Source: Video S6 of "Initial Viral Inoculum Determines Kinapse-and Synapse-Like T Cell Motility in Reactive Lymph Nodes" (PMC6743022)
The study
The authors inject a low or high dose of lymphocytic choriomeningitis virus (LCMV clone 13) into the mouse foot hock and follow transferred T cells in the draining lymph node over the first 72 h, by flow cytometry and intravital two-photon microscopy.

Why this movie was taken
It is the high-dose (7 × 10^5 pfu), 48 h post-infection condition. C57BL/6 recipients got labelled T cells one day before infection. White: polyclonal control T cells. Green: P14 CD8+ T cells, specific for LCMV gp33-41. Blue: SMARTA CD4+ T cells, specific for LCMV gp61-80. Orange: high endothelial venules (HEV), labelled with injected MECA-79 antibody. Antigen-presenting cells are not labelled. The popliteal node was surgically exposed; z-stacks (11–16 planes, 4 µm apart) were taken every 20 s for 20–30 min. A colour-key card comes first. Filled arrowheads point to example P14 cells, empty ones to SMARTA cells. Clock in min:s; scale bar 20 µm.

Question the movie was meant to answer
How do the three T cell populations behave over time in this lymph node, and do they differ from one another?

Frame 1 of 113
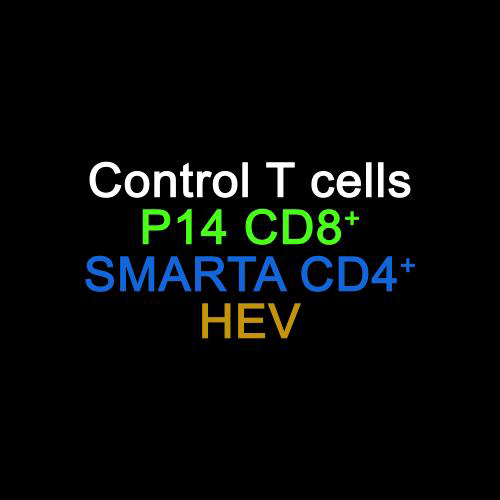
The system is a virus-draining popliteal lymph node, where T cells leave the blood through high endothelial venules and search the T cell zone, the paracortex, for antigen. In resting nodes, T cells are known to crawl along the fibroblastic reticular network at roughly 10–15 µm/min, driven partly by CCR7 and its chemokines [PMC4865483], and to touch many dendritic cells briefly. A T cell that recognises its peptide–MHC typically slows or arrests, held by receptor signalling and LFA-1–ICAM-1 adhesion, then regains motility as it starts to divide.

Three populations share this node 48 h after high-dose LCMV. P14 CD8⁺ cells can read gp33-41 on MHC class I, which any infected cell might present. SMARTA CD4⁺ cells need gp61-80 on MHC class II, mostly on professional antigen-presenting cells. Polyclonal control T cells, mostly blind to these peptides, test the tissue itself: if only the specific cells slow, antigen is the likely cause, whereas if all slow, inflammation or a damaged stroma becomes plausible. The presenting cells are unlabelled, so any contact must be inferred from arrest or clustering.

This frame is only the key naming the three T cell populations and the venules, so it shows no cells, and their present state is still unknown.

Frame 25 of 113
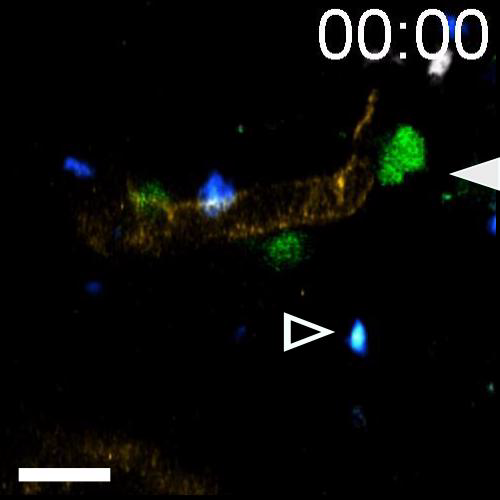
At 48 h the P14 CD8⁺ cells look like activated blasts. The marked one, just beyond the end of the venule, is about 10 by 13 µm, and another beside the vessel wall is about 9 µm, whereas resting T cells are usually 5–7 µm. Growth of this kind follows antigen recognition, as mTOR and Myc drive biosynthesis before division. The marked body is lobed, so it could also be two touching cells or one near division.

SMARTA cells are mixed: the marked one is slim and elongated, about 4 by 8 µm, as in a crawling cell, while one overlapping the venule wall is bulkier. That cell may be crossing the endothelium or merely lie above or below it. One control cell is clear, so comparison with controls will be weak.

MECA-79 shows that the venule still displays peripheral node addressin, the L-selectin ligand for lymphocyte entry. Speeds cannot be read yet.

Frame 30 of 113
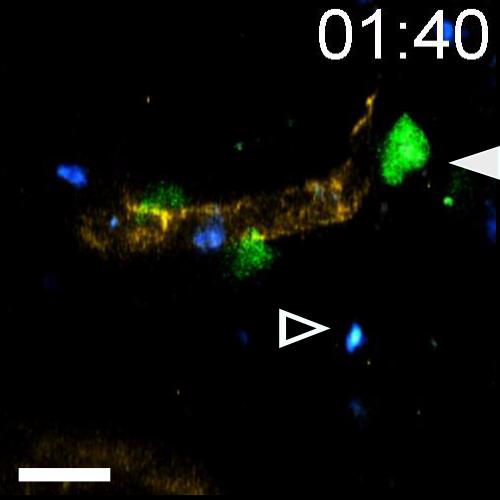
The node still permits fast crawling at 48 h, yet several antigen-specific cells are nearly stationary. A control T cell covers about 8 µm in its first 40 s, roughly 12 µm/min and typical of resting-node crawling. It reaches the marked P14 cell by 1:20, and at 1:40 a dim control signal overlaps the blast, so it is probably passing over or under it. One cell is little evidence, but it argues against general tissue paralysis. The marked P14 body shifts only about 2 µm in 100 s while its outline keeps changing, so it is nearly stationary but active, perhaps held by antigen contact; it has not divided or separated.

Arrest is not universal. The P14 cell under the venule extends a lobe along the wall, then gathers its bulk there, moving about 7 µm. The bulky SMARTA cell narrows and passes across the venule's width at about 5 µm/min. That fits crawling over or around the vessel better than being carried by blood, and matches the 5.3 µm/min measured in uninfected popliteal nodes for T cells in the perivascular channel, between endothelium and reticular cell sheath [PMC9715433]; depth remains unresolved. The marked SMARTA cell barely moves, so its slim shape, earlier likened to a crawling cell's, did not predict motility.

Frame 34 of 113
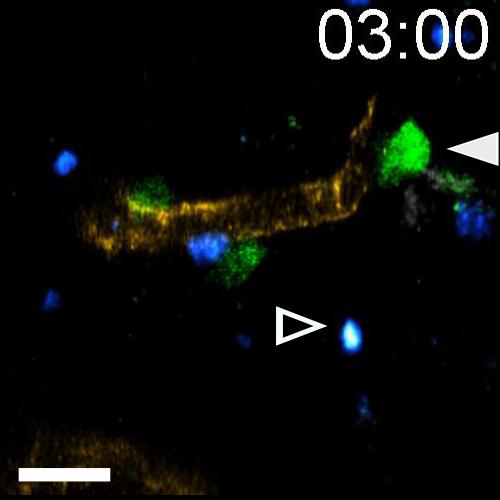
Antigen-specific cells near the venule are now slow, while a control cell pauses only briefly beside one of them. That control cell, probably the one crossing the marked P14 blast, emerges at the blast's far edge at 2:00, lingers about 20–40 s, then stretches away toward a dim P14 cell by 3:00. A short touch followed by departure suits scanning without recognition. A second, dimmer control cell nearby elongates but barely travels, so some slowing from crowding, inflammation or unresolved movement in depth remains possible.

The marked P14 cell stays nearly in place while its outline changes, and it has not divided. The marked SMARTA cell is also nearly still, and another beyond the venule's far end rounds up after drifting about 3 µm.

Below the venule, the SMARTA cell has slowed to about 1–2 µm/min and now abuts the neighbouring P14 cell, which shifts about 3 µm. In other viral infections, CD4⁺ and CD8⁺ T cells can converge on one dendritic cell to deliver help. An unseen shared presenter is possible here, but so is chance contact or overlap.

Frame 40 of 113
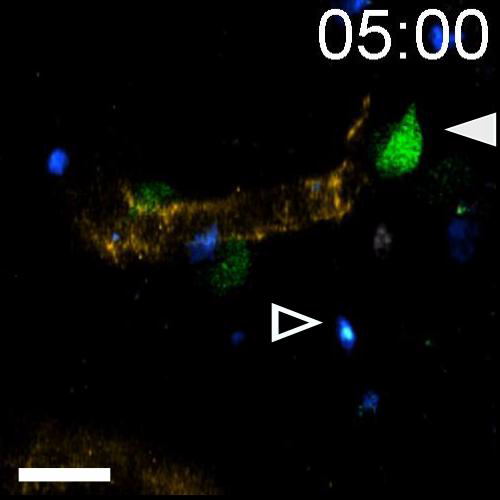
The antigen-specific cells stay nearly arrested while control cells keep crawling, so antigen-driven stopping looks more likely than tissue-wide paralysis. Between 3:00 and 4:00 the control cell that had touched the marked blast slides across a dim P14 cell, at first at more than 10 µm/min, then leaves view. The second control cell remodels its shape repeatedly and travels about 9 µm in two minutes, with one quick step and then slower crawling. Two cells remain a small sample.

The marked P14 and SMARTA cells shift about 1 µm, as the venule does, so they are essentially immobile in the tissue. The P14 blast nevertheless draws out a tapered tip that persists from about 4:20, probably actin-driven probing from a body that has not yet followed. The SMARTA–P14 pair below the venule stays together for the full two minutes, weakening the chance-contact reading, though a shared presenter remains unproven. A SMARTA cell near the dim P14 cell drifts about 4 µm, so restraint is not absolute.

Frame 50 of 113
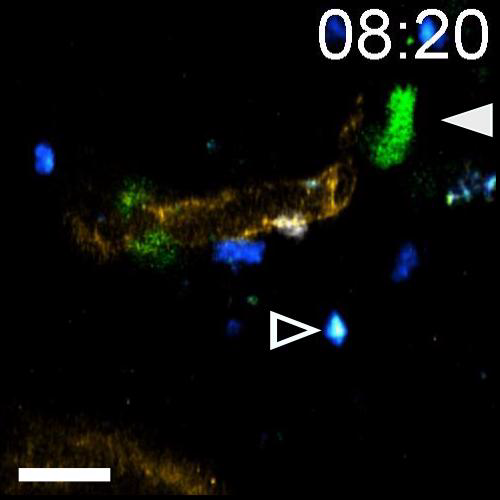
At 48 h, antigen-specific slowing is partial and reversible rather than population-wide. The P14 cell below the venule leaves its SMARTA neighbour: from about 5:20 it crawls along the wall, pauses near 6:20–6:40, then goes on, covering about 16 µm by 8:20, or 5 µm/min. The SMARTA cell elongates and crawls about 9 µm the other way. Their parting weakens my idea of a lasting shared presenter, though a brief encounter remains possible; both may be using the sheath around the vessel as a track. Another SMARTA cell, near the dim P14 cell, travels about 12 µm, so my contrast between arrested specific cells and crawling controls was too clean.

The marked SMARTA cell still hardly moves beyond tissue drift. The marked P14 blast extends its tip, then fills it, becoming a column about 17–18 µm long: the front gains about 4 µm while the rear lags. It is polarising and beginning to creep, with no division.

A control cell crawls about 20 µm to the venule by 7:40, then slows there, probably along its outer surface; its brightening suggests a depth change.

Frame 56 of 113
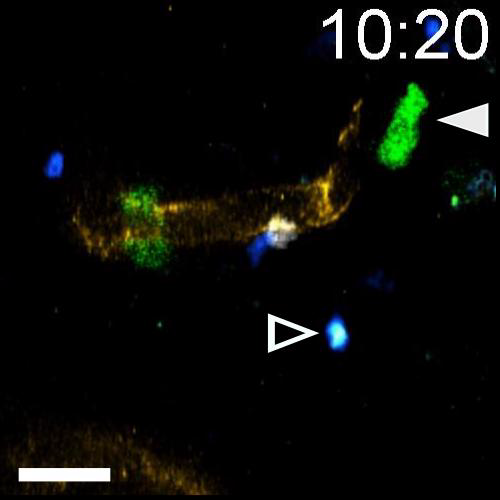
All three populations now contain slow or paused cells, so stopping is not tied cleanly to antigen here. The control cell that crawled to the venule shifts only about 2 µm in two minutes, straddling the wall's outline while reshaping. It may be lingering perivascularly or embedded among endothelial cells, but no crossing is seen. The SMARTA cell creeps about 3 µm/min toward it, narrowing until the two touch from about 9:20; since the control cell is mostly blind to these viral peptides, this contact could simply reflect a shared path along the vessel.

The marked P14 blast draws in its dim rear lobe by 9:00, and the whole cell edges forward only 1–2 µm. It stays polarised and undivided but very slow, as if still partly held. The P14 cell that had crawled along the wall has paused too. The marked SMARTA cell remains fixed, while another near the dim P14 cell fades, probably moving out of the imaged depth.

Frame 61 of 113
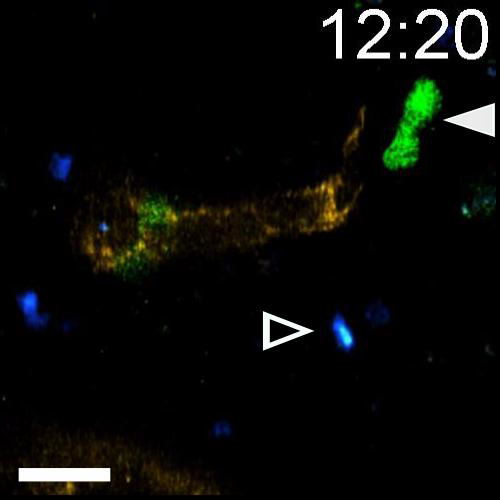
The marked P14 blast is creeping forward while it changes shape. A waist appears at 11:00, nearly disappears by 12:00 and returns by 12:20, making a dumbbell about 20–22 µm long. Over these two minutes the front moves on about 2 µm and the rear follows by a little less. A cleavage furrow would usually keep narrowing, so the relapse favours one flexible cell, perhaps squeezing its body through a tight gap, or two tightly apposed cells. Division remains possible but is not shown.

The control cell at the venule fades from 10:40, leaving a dim remnant just outside the wall by 11:20, while its SMARTA neighbour also fades. Their contact was thus seen for about a minute and a half. Both probably left the imaged depth, so neither entry nor exit across the endothelium can be claimed.

SMARTA behaviour stays mixed. The marked cell pivots and slims without travelling, while a dim one creeps about 7 µm to lie beside it, at roughly 3 µm/min. A shared antigen-presenting cell could draw them together, but depth overlap could too. The lower P14 cell at the venule shifts about 4 µm along the wall, ending its pause.

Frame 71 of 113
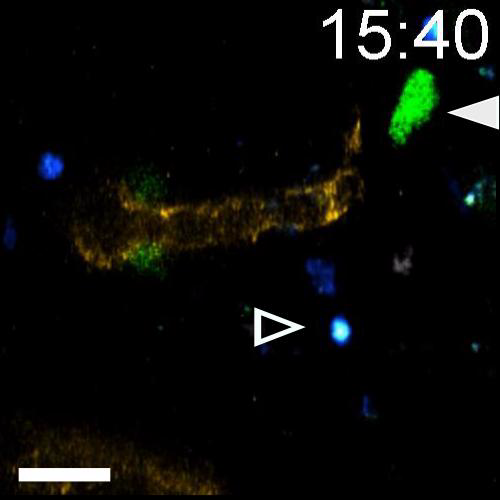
The marked P14 blast completes a slow crawling step. Its narrow waist resolves by 13:20 as the rear lobe is drawn in: the rear advances about 5 µm and the front about 2 µm, the body shortens from about 21 to 17 µm, and no daughters separate. Tip first, then waist, then rear retraction is the order expected of amoeboid crawling through a tight space, so division or two apposed cells become less likely.

A SMARTA cell comes into view within the venule's outline at 12:40, holds position until about 14:00, then fades toward the wall. Blood would have carried a free cell off, so it is probably adherent or outside the vessel; exit into the tissue is possible but unresolved. The marked SMARTA cell rounds up in place. Its companion stays close until 14:40, then fades or departs, so their association lasted minutes, as a shared presenter or chance could explain.

A faint control cell seems to sit still from about 13:00 to 15:00, then moves about 6 µm in 40 s. Pausing can therefore occur without cognate antigen, so a short stop is not by itself a sign of recognition.

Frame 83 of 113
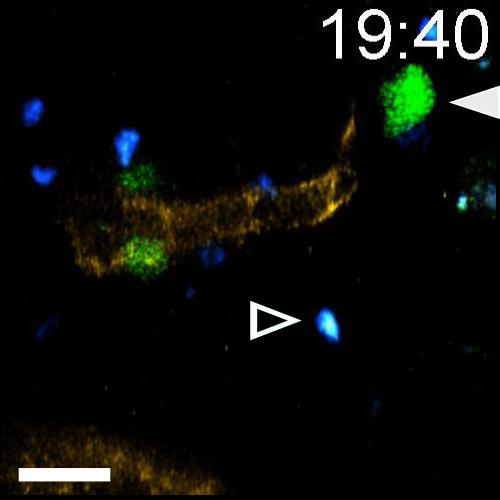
The two antigen-specific populations now diverge more clearly: all three bright-enough P14 cells stay put, while most SMARTA cells crawl. The marked P14 blast stops creeping, loses its elongated, polarised form after 16:20 and broadens to about 12 by 16 µm without travelling beyond tissue drift. It may be spreading against an unseen presenting cell or rounding before mitosis, but no furrow appears. The two P14 cells at the venule also hold position.

The dimmer SMARTA cell near the marked one creeps until 18:20, then covers about 12 µm in 80 s along the vessel. Near the venule's far end, a SMARTA signal comes in from the edge of view, is two-lobed by 16:40 and meets the resident SMARTA cell at about 17:00; by 17:40 three bodies touch. Two then leave at roughly 7–9 µm/min while one stays. The extra body most simply means that two cells arrived together; division is not shown.

Broader MHC class I presentation could explain longer CD8⁺ arrest. A dim SMARTA cell overlaps the marked blast from 18:20, but contact is unproven. The control cell fades by 17:40, removing that comparison.

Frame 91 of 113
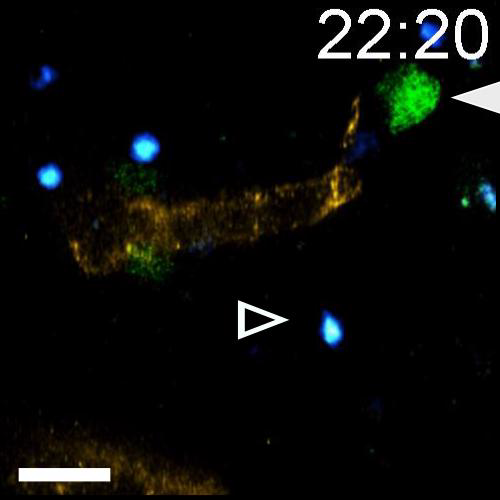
SMARTA cells near the venule's far end shift from crawling shapes to a slow, rounded state, which softens my earlier split between stationary P14 and mostly crawling SMARTA cells. From 20:40, a wedge-shaped cell and a crescent-shaped one become compact and brighten. By 22:20 both are nearly round, about 5–6 µm across; the first travels only about 3 µm beyond tissue drift, the second hardly at all. Loss of polarity could follow a T cell receptor stop signal, but ordinary pausing or a depth change could also explain it. A third SMARTA signal shifts about 7 µm between 20:00 and 20:40, then holds still, if it is the same cell.

The marked P14 blast stays anchored and broadens to about 14 by 15 µm without a furrow, so spreading or premitotic rounding both remain possible. The dim SMARTA cell overlapping it is lost after 20:40; one reappears about 11 µm away by 22:00, so any contact was probably brief. The two venule-side P14 cells also remain in place, dimming.

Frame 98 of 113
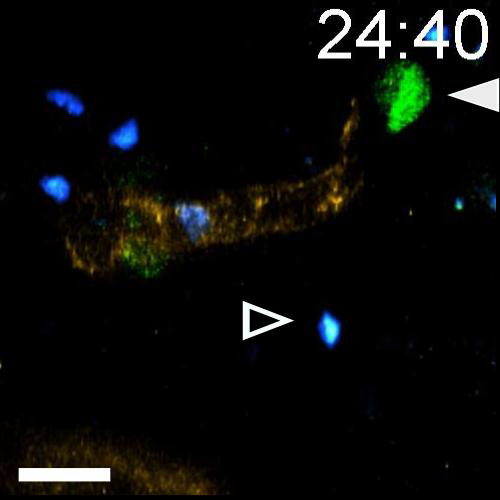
The SMARTA cells near the venule's far end leave their rounded, slow state within about three minutes. The formerly wedge-shaped cell, compact at 22:20, moves about 5 µm in the next minute while still rounded, then regains a pointed outline by 24:40. Its neighbour turns oval and shifts about 3 µm, while the third stretches to about 8 µm long and moves about 7 µm. Movement while round, followed by quick repolarisation, favours brief pausing over the stable T cell receptor stop I raised earlier.

A probable SMARTA cell, dim at the venule's lower edge until 23:00, becomes two-lobed by 23:40, then gathers into a compact body within the vessel outline by 24:40, travelling about 6 µm. It could be squeezing through the wall or crawling over it; its inward path argues against simple exit from blood.

The marked P14 blast remains anchored but narrows to about 12 by 15 µm, weakening the premitotic-rounding idea. The marked SMARTA cell also stays, as does the lower venule-side P14 cell; the upper one nearly fades out.

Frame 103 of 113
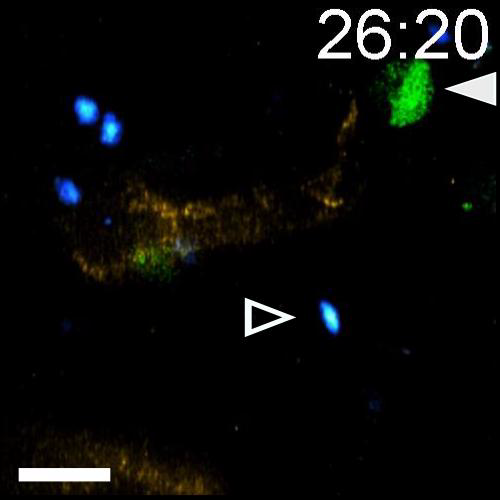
Two of the SMARTA cells near the venule's far end converge instead of staying arrested, their centres closing from about 15 to 7 µm. The formerly stretched cell is compact by 25:00, while its neighbour changes outline repeatedly as the gap narrows. A shared presenting cell could draw them together, but so could a common stromal path; at 26:20 they are only just meeting. The third mostly follows tissue drift.

The probable SMARTA cell within the venule outline dims by 25:40, then appears as an elongated signal at the lower wall by 26:00, next to the venule-side P14 cell. Its inward path has thus reversed, which fits crawling within or along the wall better than steady passage inward. Exit toward the tissue is again possible, but depth and its mixed label leave this open.

The marked P14 blast stays anchored, with a dense crescent-shaped body and dimmer lobe, and does not divide. The marked SMARTA cell slims but barely travels.

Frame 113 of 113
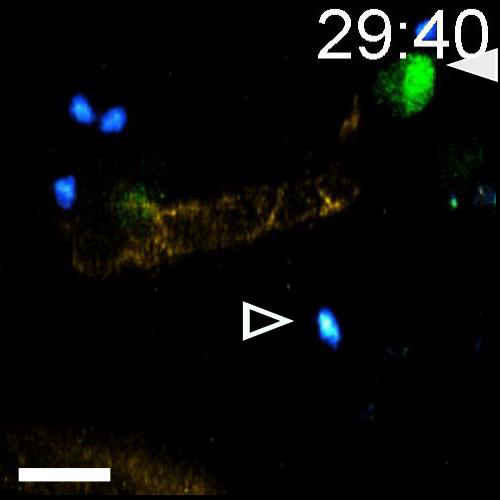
The pair of SMARTA cells near the venule's far end meets and then loosens: they press together from 27:00, are hardest to tell apart at 28:00, and by 29:40 a narrow gap separates them, with centres about 7 µm apart. Contact of roughly two minutes suits passing interaction or a briefly shared presenter, but neither is shown.

At the venule, a P14 signal rises at the upper side of the vessel's outline from 27:00 as the lower P14 cell fades by 28:40. Both are visible at 28:00, about 10 µm apart. Two cells changing depth could explain this, but so could one stretching across or over the vessel. The SMARTA-like signal at the lower wall also fades, leaving its route unresolved.

The marked P14 blast, about 13 µm across and undivided, creeps forward another 2–3 µm, while the marked SMARTA cell reshapes but moves only about 2 µm. Across the half hour, this P14 cell crept about 15 µm in slow bouts separated by a long hold, whereas the marked SMARTA cell was the firmest arrest; other SMARTA cells range from slow to crawling. Prolonged slowing is consistent with antigen contact, which is not visible here. Controls, too few to compare rigorously, both crawl and pause, which argues against complete tissue paralysis.

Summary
In this draining node 48 h after high-dose LCMV, T cells show mixed, stop-and-go behaviour around a venule that still carries peripheral node addressin. P14 cells are large, which suggests prior activation; antigen presentation itself is unseen. Early on, one control cell crawls at about 12 µm/min, touches the marked P14 blast, pauses under a minute and moves on; another reaches the venule by 7:40, then pauses. The lower P14 cell stays beside a SMARTA cell until about 5:20, then crawls about 16 µm along the wall by 8:20.

The marked P14 cell moves in bouts. From 3:00 to 13:40 it advances about 11 µm, roughly 1 µm/min, by putting out a tip, forming a waist at 11:00–12:20 and drawing in its rear. It then holds almost still until about 24:40, broad and rounded, and creeps about 4 µm more by 29:40, without dividing. The marked SMARTA cell shifts only about 2–3 µm over the same time and is the firmest arrest. Other SMARTA cells crawl, round up by 22:20, and meet and loosen between 27:00 and 29:40.

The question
Partly answered. The populations are not uniformly arrested. The marked P14 cell is slow with a long hold, and those at the venule alternate pauses with crawling; SMARTA cells range from fixed to crawling at about 7–9 µm/min; the two traceable control cells average roughly 9–11 µm/min while crawling, but one also pauses for minutes. In the uninfected-node movie of the same study, cells of all three populations mostly crawl, with typical steps of roughly 8–12 µm/min, so the specific cells here are slower than that. Frames 34, 65, 98 and 113 show the P14 advance, hold and final creep, and the near-fixed SMARTA cell; frames 25–50 show control crawling, and 56 and 71 control pausing. Antigen recognition could explain the prolonged slowing, but no presenting cells are visible, and infection can also slow T cells without cognate antigen, as in Toxoplasma-infected nodes [PMC2700268]. Few controls remain trackable, especially after 17:40, so neither a rigorous population difference nor partial tissue-wide slowing can be settled. Complete tissue paralysis is unlikely.

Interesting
1. The marked P14 cell's waist appears, relaxes and returns before its rear is drawn in and the body advances; movement then stops for about ten minutes. It may squeeze slowly through a stromal gap and then be held by a presenter. The shape change and the stop are clear; the cause is a guess. Label stroma, dendritic cells and F-actin, with finer depth sampling.

2. The marked SMARTA cell stays slim, about 4–5 by 6–8 µm, yet nearly fixed, whereas the P14 cell is about 13 µm across. CD4⁺ arrest may precede growth, or this cell may be unhealthy. Confidence is moderate for the contrast, low for its meaning. Test with calcium or Nur77 reporters, viability labels and flow cytometry of cell size and CD69.

3. Two P14 cells remain near the venule for much of the movie, although one relocates along the wall at about 5 µm/min. In uninfected popliteal nodes, T cells crawl at 5.3 µm/min, often for many minutes, in the channel between endothelium and reticular cells [PMC9715433], so this may be a perivascular route rather than retention by dendritic cells. Confidence is low because depth is unresolved. Label dendritic cells, the lumen and basement membrane, then block MHC class I presentation.

